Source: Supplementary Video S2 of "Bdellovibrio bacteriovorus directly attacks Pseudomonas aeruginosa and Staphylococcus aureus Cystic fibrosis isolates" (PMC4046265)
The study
The authors mix Bdellovibrio bacteriovorus strain HD100, a swimming bacterium known to prey on Gram-negative bacteria, with Pseudomonas aeruginosa or Staphylococcus aureus isolated from cystic fibrosis patients. They test its effect on these bacteria in broth cultures and biofilms.

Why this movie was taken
It is one of two light-microscope clips made to observe HD100 directly with S. aureus, which is Gram-positive. Bright field, hanging drop, 100X magnification; no stain or fluorescent marker is mentioned, so colours are not reporters. Single panel. The paper gives S. aureus as spheres about 1.0 µm across and B. bacteriovorus as rods about 1.2 by 0.4 µm. In the companion clip it calls the blue bodies S. aureus; it does not label the objects in this one. No scale bar or clock is visible in the frames supplied. The companion clip is timed at 25 frames per second; timing here is not stated, and many frames are repeats, so playback speed is uncertain.

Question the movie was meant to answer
How do B. bacteriovorus cells move and behave near S. aureus cells, and does this change during the clip?

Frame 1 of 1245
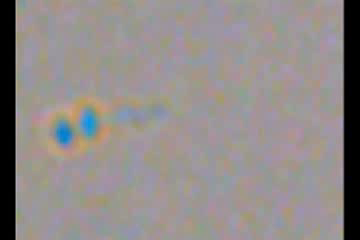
The system is a predator meeting a bacterium it should not be able to invade. In other work, *B. bacteriovorus* swims with a single sheathed polar flagellum, collides with Gram-negative cells, attaches by its opposite pole, and enters the periplasm, where it digests the host and grows. *S. aureus* is non-motile and has no outer membrane or enclosed periplasmic space to host it, only thick peptidoglycan with teichoic acids facing outward. Any feeding would probably have to happen from outside, with the predator held against the wall. The movie can test whether the predator approaches, lingers or stays attached; motion alone cannot show killing.

At the start, two compact, strongly refracting cells lie side by side, probably *S. aureus*, perhaps sisters still paired after division, since cocci often stay together. They look slightly elongated rather than round, which blur or image stretching could explain, so their identity stays provisional. Extending from one of them is a faint, broken chain of much weaker contrast, possibly one or more thin *B. bacteriovorus* cells, or cells out of focus. Both dense cells keep distinct outlines, with no visible sign of lysis. Closeness does not establish attachment, and one frame cannot show who is swimming.

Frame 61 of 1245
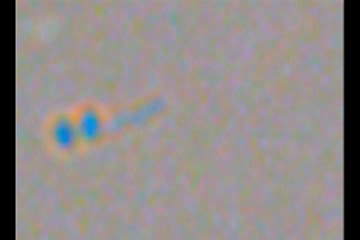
The faint slender body stays beside the coccus pair instead of swimming off, suggesting that something holds it there. In other work, free *B. bacteriovorus* swims at tens of micrometres per second, fast enough to cross a field this small almost at once. Early in the interval this body swings to a steeper angle and then largely keeps it, with one end always next to the same coccus. Attachment by a pole could explain this, but its near end also seems to shift during the swing, so loose adhesion or a non-swimming cell nudged by Brownian motion remains possible.

The earlier broken chain now reads as a nearly continuous rod. If the cocci are about 1 µm across, it is roughly 2 µm long. That exceeds the 1.2 µm given by this study, but *Bdellovibrio* cells elsewhere span 0.5 to 2.5 µm (PMC8289219), so one long predator is possible, as are two end to end. The cocci stay paired and dense, with no sign of lysis. A pale, blurred body wanders in near the field edge late, probably an out-of-focus cell or particle.

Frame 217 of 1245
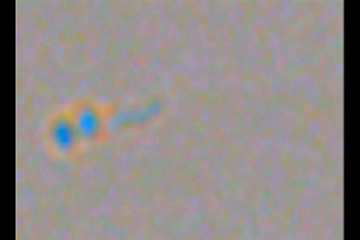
The slender body stays beside the same coccus throughout, wavering only slightly, so the association outlasts a chance swim-past. Its near end keeps almost the same place while the outer part varies a little in angle, which fits a tethered pole. The coccus's bright halo hides the gap between them, so contact itself is unresolved, and a non-motile cell resting on the glass beside the pair would look similar.

The body looks nearly straight at times and gently bent at others, ending with its outer half tilted more steeply than its inner half. Two short cells joined end to end could hinge this way, and a single curved, vibrio-shaped cell rolling on its axis could too, but the change is close to the image noise.

The cocci remain paired and dense, with no sustained loss of contrast, so lysis is not apparent. The pale body wanders with frequent reversals, comes within roughly 2.5 µm of the outer coccus, then drifts back out and fades. That jitter fits Brownian motion of an out-of-focus cell or particle, with no directed approach. A small darker body also appears briefly toward the far side, possibly a swimmer.

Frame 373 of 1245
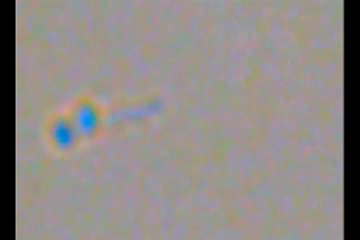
The slender body behaves like something hinged next to the coccus. Its outer end swings about ten degrees steeper, then falls back to its starting angle, while its near end hardly moves. A swing that reverses and carries the cell nowhere fits Brownian jostling of a tethered or resting cell better than directed swimming, though weak flagellar pushing cannot be excluded. When the swing is steepest the outer tip loses contrast, probably because it tips out of focus.

As the body swings back, the nearer coccus shifts by less than 0.1 µm and the pair's axis turns about four degrees the opposite way. Linked cells could pivot like this, but so small a shift is only weak support for attachment, and independent jostling could do the same.

The body briefly looks split near its middle, then becomes continuous and nearly straight, so two cells end to end remains possible but unproven. Both cocci stay paired and dense, without visible lysis.

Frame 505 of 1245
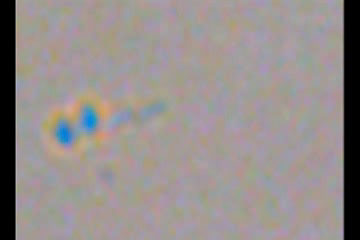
A fast body, probably a free *B. bacteriovorus*, crosses the field beside the pair midway without stopping. It is seen as a short rod beyond the outer coccus, then as a paler blur past the slender body, then farther on in the same direction. If the cocci are about 1 µm apart centre to centre and playback is real time, it covers some 8 µm at about 23 µm/s, far beyond Brownian drift. The slender body keeps its angle, so the pass neither captures the swimmer nor frees the resident.

The slender body often resolves into two segments with a weak gap near its middle, most clearly at the end, each roughly 1 µm long. Two short predators in line would look like this, and so would one long cell with uneven contrast. It wavers slightly but does not leave, so tethering or resting on the glass remain the best explanations.

Late in the interval a small dark body lies against the outer coccus's halo, and moments later one lies below the pair, perhaps the same visitor. It is not seen to attach. The nearer coccus's centre dims to match its partner's, probably a slight change in focal height. Both cells keep distinct outlines, without visible lysis.

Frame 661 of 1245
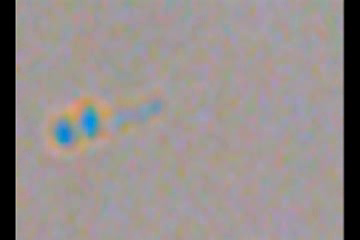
Two probable free *B. bacteriovorus* sweep past the group, and neither is held. The blurred body below the pair at the start moves off past the slender body's outer tip, within about 1 µm of it, and on to the far edge, roughly 9 µm in 0.5 s at real-time playback, or about 19 µm/s. Later another enters from the far side, is seen against the cocci's halo above the gap between them, and is next well beyond the pair, at about 26 µm/s. Whether it strikes a coccus or passes above the focal plane is unresolved, but it does not stop for as long as a few frames.

The slender body stays beside the same coccus through both passes with no lasting change of angle. Its stillness beside such swimmers fits a cell whose flagellum is idle, or one stuck to the coccus or the glass.

The gap seen along it closes for much of the interval, so uneven contrast in one long cell remains as likely as two cells. At the end the inner part lies flatter and the outer tip tilts up, though the bend is barely above the noise. Both cocci stay paired and dense, without apparent lysis.

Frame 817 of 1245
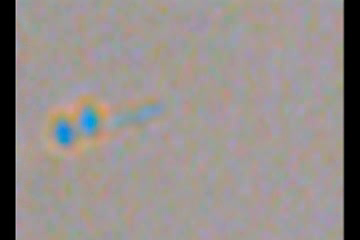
The group hardly changes: the slender body stays beside the same coccus without departing, shortening or drawing closer. The bend noted at the end of the last interval is gone almost at once, and the body finishes nearly straight. That bend was therefore probably flicker or slight rolling, and I gave it too much weight as evidence for a hinge.

The cocci's own stillness matters too. Freely suspended cells about 1 µm across should wander a micrometre or more within a few seconds by Brownian motion, yet each coccus stays within about 0.1 µm. If playback is near real time, the cocci are probably held to the coverslip. The slender body could be stuck there independently, so its long stay is weaker evidence of predator attachment than it first seemed.

Midway, another probable swimmer appears about 2.5 µm beyond the slender body's tip and heads away to the far edge, about 6 µm in 0.24 s at real-time playback, or 25 µm/s. Its speed contrasts with the resident's stillness. Both cocci remain dense and paired, without apparent lysis.

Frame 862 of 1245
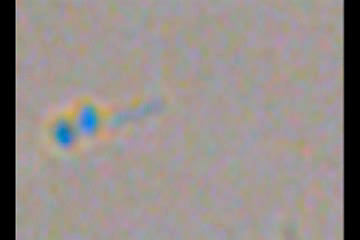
The slender body is still held beside the same coccus, and the pair has not moved, so the association or shared sticking to the glass continues. The body tilts a little more steeply late in the interval and then settles back, with its near end still next to the coccus. A small, reversing swing like this fits thermal jostling of a held cell, and shows no sustained flagellar push or entry into the coccus.

The new feature is a faint, blurred body at the far edge of the field, well away from the group and visible only at the end. It could be a free-swimming *B. bacteriovorus* entering the field, but a drifting cell or particle coming towards focus would look the same. Its path in the coming frames should help decide.

At the same moment the outer coccus and the slender body look slightly darker or weaker. Because this affects both together, a small change in focus or image encoding is likelier than damage. Both cocci keep their outlines, without apparent lysis.

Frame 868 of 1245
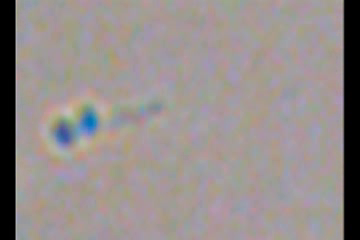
A fast swimmer, probably a free *B. bacteriovorus*, seems to cross the field without engaging the cocci. The blurred body from the far edge is next seen as a short, slender cell well inside the field, several cell widths from the group, with its long axis roughly along the line joining the two positions. If the cocci are about 1 µm wide, it is about 1 µm long and moved roughly 3.4 µm within three frames. At 25 frames per second that is about 30 µm/s, far faster than Brownian drift and consistent with flagellar swimming. The estimate assumes one cell and real-time playback. Moments later it is gone, out of the field or focus, with no visible turn toward the pair.

The slender body beside the coccus stays put, in contrast to this swimmer. The cocci, especially the outer one, darken as their halos change, probably from refocusing or slight tilting; their outlines persist, without apparent lysis.

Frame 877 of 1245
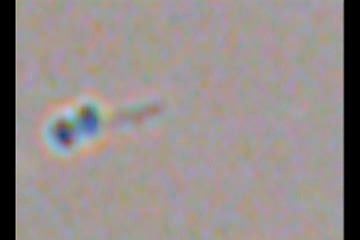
The cocci and slender body hold their arrangement while all three sharpen together, so the group most likely comes into a different focus, with no sign of a reaction to a predator. The change continues the darkening already under way and deepens over several frames, as a focus adjustment would: both cocci gain darker centres and crisper halos, and the slender body strengthens along its length. A lysing coccus would be expected to lose contrast, probably without its partner and the slender body changing in step. My last note's suggestion of tilting cocci is therefore less likely than a shared optical change.

In this clearer view the slender body is nearly straight and continuous, which modestly favours one long cell, although two cells end to end could still be blurred together. A bright halo still hides any contact with the nearer coccus.

A faint patch appears once beside the outer coccus and is gone by the end. It could be another swimmer or only noise, and nothing is seen to attach.

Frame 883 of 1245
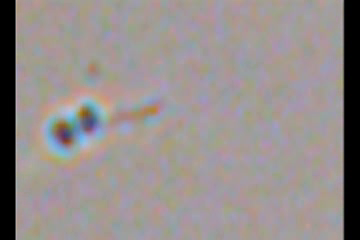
A small body, possibly another free *B. bacteriovorus*, appears beside the pair, roughly two coccus widths from the nearer cell and clear of its halo. It was not evident there at the start of the interval and holds one position in the last two frames. Because many frames are repeats, that does not show it has stopped. It looks shorter than a typical predator seen side-on, so it could be a rod viewed nearly end-on, or a particle coming into focus. It has not touched a coccus.

The cocci and slender body sharpen together again without moving, which continues the shared optical change. The slender body's outer part is now crisper than its inner part, so it may lie slightly tilted.

Both cocci now look longest across the pair's axis, as sister *S. aureus* flattened against a shared septum would. This makes the image stretch suggested in the first note less likely, though colour fringing could exaggerate the shape. Neither shows lysis.

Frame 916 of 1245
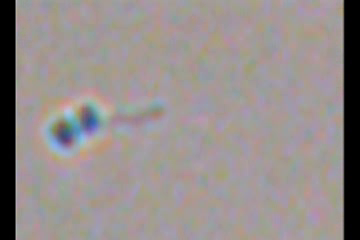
The visitor beside the pair leaves without attaching: it is gone by the next view, which fits a free *B. bacteriovorus* swimming away or any small body leaving focus. A pale, blurred patch then appears briefly across the field, roughly 8 µm away if the cocci are about 1 µm wide. A swimmer could cover that distance in the time available at real-time playback, but no path links the two, so they may be different objects.

The slender body stays beside the same coccus. Its inner part regains contrast, and a shallow bend, with the outer part tilted upward, now persists through most of the interval. I dismissed the earlier bend as probably flicker or slight rolling; this longer-lasting one supports a real curve, either a vibrio-shaped cell or two short cells meeting at an angle.

Cocci and slender body later soften together, probably through focus or encoding. Both cocci stay paired, without visible lysis.

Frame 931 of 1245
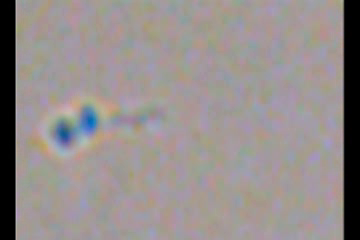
The group keeps its arrangement and its optical state drifts: both cocci and the slender body lose contrast steadily over the interval without moving apart. The nearer coccus changes most, exchanging its dark centre for a paler, more even one, while its partner follows less completely. Lysis of the nearer cell could make it paler, but its outline stays compact and the slender body fades over the same period. A slow focus shift is therefore likelier, perhaps with the two cocci sitting at slightly different heights.

The slender body's outer tip weakens more than its inner part and is barely visible at the end, which fits a body tilted out of the focal plane, as suggested earlier. Its shallow bend persists until the tip fades, so a real curve or an angled join between two cells remains plausible. Its near end stays beside the same coccus, with no shortening toward it that would suggest entry. No visiting swimmer is evident.

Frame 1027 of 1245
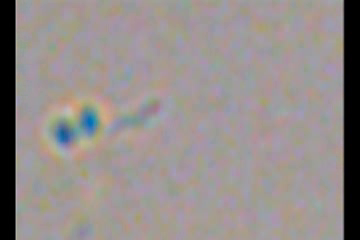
Two probable *B. bacteriovorus* swim right across the group without lasting capture, and neither moves the resident body. One runs past the slender body from one side of the field to the other. Soon after, another enters from the far edge, meets the slender body's outer tip, runs along above the body and passes the cocci's far shoulder, about 10 µm in 0.5 s at real-time playback, or 21 µm/s. Contact is unresolved, but the body keeps its angle afterwards.

About a second later the slender body pivots in a way that weakens the case for attachment by its pole. It tilts more steeply as its outer tip swings up and its near end drops along the flank of the coccus. Ends moving in opposite directions suggest rotation about its middle, as expected if it is stuck to the glass there or only loosely held; a firm polar hold should keep the near end fixed. Earlier notes leaned too much on a hinge, although sliding along the wall remains possible. Its bend is clearest now, supporting a curved cell or two cells at an angle.

A pale, out-of-focus body hovers below the pair, and at the end a faint small body appears at the field edge. The cocci stay paired and dense, without visible lysis.

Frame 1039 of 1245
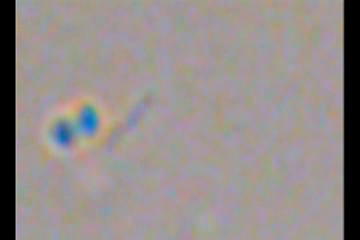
A fast swimmer, probably a free *B. bacteriovorus*, passes right beside the pair without staying. The faint body near the field edge in my last note is next seen against the cocci's halo, then on the opposite side of the nearer coccus, then far beyond, veering off before it disappears. If the cocci are about 1 µm across and playback is real time, it covers about 7.4 µm in 0.36 s, roughly 20 µm/s, with at most a slight slowing beside the cocci. Its path lies across the narrow space between the nearer coccus and the slender body, or above it, so a brief collision is plausible, but contact is unresolved.

After it passes, the slender body turns about 20 degrees steeper. The swimmer may have nudged it, but the turn had begun before the swimmer came into view, and earlier close passes left the body unmoved. Its near end slides farthest, along the coccus's flank, further weakening a fixed polar hold. A gap reopens along it, reviving the two-cell possibility. The cocci stay dense and paired.

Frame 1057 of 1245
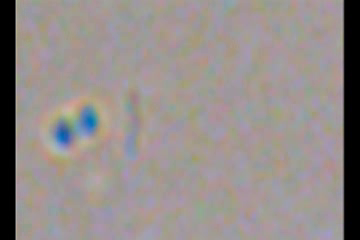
The slender body lets go of the coccus's flank, ending an association that had lasted nearly the whole clip without visible entry. It turns about 40 degrees within three frames, swinging its near end out by roughly a coccus width while its outer end swings inward. It then stands nearly upright beside the pair, with clear background between it and the halo, and only wavers.

Its middle moves only a little, so it probably pivots on a weak hold to the glass; earlier suggestions of polar attachment to the coccus now look unlikely, although loose, reversible contact remains possible. The turn comes soon after the swimmer's pass, but the body had started tilting before it, and earlier passes just as close left its angle unchanged, so a trigger is doubtful. Thermal rotation, or a brief flagellar push by the body itself, could also free it; no sustained swimming follows.

The lower part bends variably against the upper, consistent with a curved cell or two joined cells. The pale body below the pair stays nearby, still out of focus. The cocci neither move nor visibly lyse.

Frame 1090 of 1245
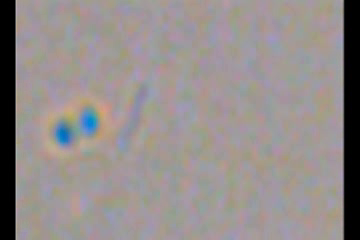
The slender body rocks about its middle rather than swimming away, which supports a weak hold to the glass now that it is clear of the coccus. It stays nearly upright and tips slightly one way and then the other. Late in the interval it turns about 20 degrees from upright, bringing its lower end partway back toward the pair while its upper end swings outward. Thermal rotation would reverse like this with so little net travel. The swing partly undoes the earlier turn, so any return to the coccus could be chance, and a gap to the halo still remains.

The faint patch below the pair fades as it appears to drift roughly 1 µm farther away, as a loose, out-of-focus cell or particle carried by Brownian motion would.

Both cocci keep their places and outlines. They become paler together at the end, probably through focus or encoding, without apparent lysis.

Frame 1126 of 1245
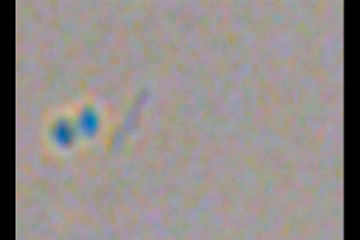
The slender body keeps rocking about its middle, bringing its lower end back to the coccus's halo without being captured. It first leans about 25 degrees farther over, so that end meets the edge of the halo, then swings most of the way back, and by the end has partly leaned in again. Its middle stays nearly in place. Reversals like these fit thermal rotation on a weak hold to the glass, and I see no steady push toward the coccus. If the wall were strongly adhesive, the returning end would probably have stuck, though the halo hides whether they touched.

The body's lower part looks slightly offset from the upper at the end, which again allows two loosely joined cells. Both cocci and the slender body gain contrast at that moment, so focus or encoding is the likelier cause.

The pale, out-of-focus body goes on drifting below the outer coccus, faint but not lost, and no swimmer is evident. The cocci remain paired and in place, without apparent lysis.

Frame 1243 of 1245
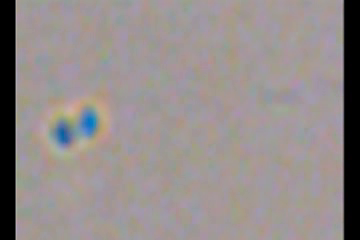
The slender body becomes active and swims away, so it is probably a living motile bacterium that neither *S. aureus* cell holds. It first rocks as before, and a probable swimmer at about 19 µm/s comes within 2 µm of its lower end without visible attachment. The body then swings past upright while its middle shifts about half a coccus width away, so its hold gives way.

In the last seconds it flips back and forth across upright, twice turning by 80 to 90 degrees within three frames. I estimate that heat alone would turn a free rod of 2 µm by only 15 to 20 degrees in that time at real-time playback, so a working flagellum probably drives these turns. One end or the other meets the nearer coccus's halo several times and comes away.

Finally it points away from the pair and leaves almost along its own length, appearing at successive positions across the field at roughly 15 to 20 µm/s, close to the free swimmers' pace. The pale body below the pair shows no matching drift, so bulk flow is a poorer explanation. Its fading fits swimming out of focus.

The cocci remain paired, dense and unmoved, without visible entry or lysis, though outline alone cannot exclude slower damage.

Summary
*B. bacteriovorus* finds prey by fast flagellar swimming and collision. In Gram-negative hosts it then attaches by its non-flagellated pole (PMC6985089) and enters the periplasm, a space *S. aureus* does not offer. Here two dense, paired cells, probably *S. aureus*, stay in place and keep their outlines from frame 1 to frame 1243 (about 50 s if playback is 25 frames per second). Small bodies, probably free predators, cross the field at about 20 to 30 µm/s. Several pass close to the pair (frames 439 to 448, 499 to 517, 622 to 631, 970 to 976, 979 to 991 and 1027 to 1036), and none stays. A slender, unlabelled body about 2 µm long lies beside the nearer coccus until about frame 1039, wavering only slightly. It swings clear by frame 1042 (42 s) and rocks about its middle. It then flips rapidly (frames 1192 to 1234) and swims off across the field (frames 1234 to 1243, 49 to 50 s). This fits a weak, reversible hold, on the glass or the coccus, better than firm attachment by a pole. The cocci's contrast changes, as at frame 877, are probably optical.

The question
The movie answers this partly. Probable *B. bacteriovorus* cells behave in two ways near the cocci: free swimmers pass within a cell length and go on at once, while one slender body stays beside a coccus for about 40 s, separates, lingers and finally swims away. Behaviour therefore does change, from long residence to departure, but neither lasting capture nor entry is visible. The departure makes it likely that the resident was a motile cell all along, held or idle. In the companion clip a similar long, curved body swings with one end beside a coccus, so such stays may recur. Unlabelled cells, halos that hide contact and uncertain playback speed leave attachment and feeding unresolved. Intact outlines over a clip this short cannot exclude slower killing.

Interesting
First, the resident body stays nearly still for about 40 s, then turns 80 to 90 degrees within three frames and leaves at roughly 15 to 20 µm/s (frames 1192 to 1243). This looks like a flagellum that was idle or stalled and started again, with moderate confidence. A flagellar or membrane-potential label would show when the motor restarts, and controls without *S. aureus* would show whether cells linger on glass anyway.

Second, the swimmers do not stop at the cocci and do not dislodge the resident. Earlier close passes (frames 499 to 517, 622 to 631 and 979 to 991) left its angle unchanged, and its release after the pass at frames 1027 to 1036 began by frame 1024, before that swimmer appeared. A chance coincidence is therefore likelier than a trigger. Scoring dwell time per collision against Gram-negative prey would test whether the *S. aureus* wall simply fails to hold predators.

Third, the body shows an intermittent gap or bend (frames 505, 1027 and 1039). Its length lies within the 0.5 to 2.5 µm reported for curved *Bdellovibrio* cells (PMC8289219), so one long curved cell is possible, as are two joined cells. A membrane stain would show a septum if there is one.

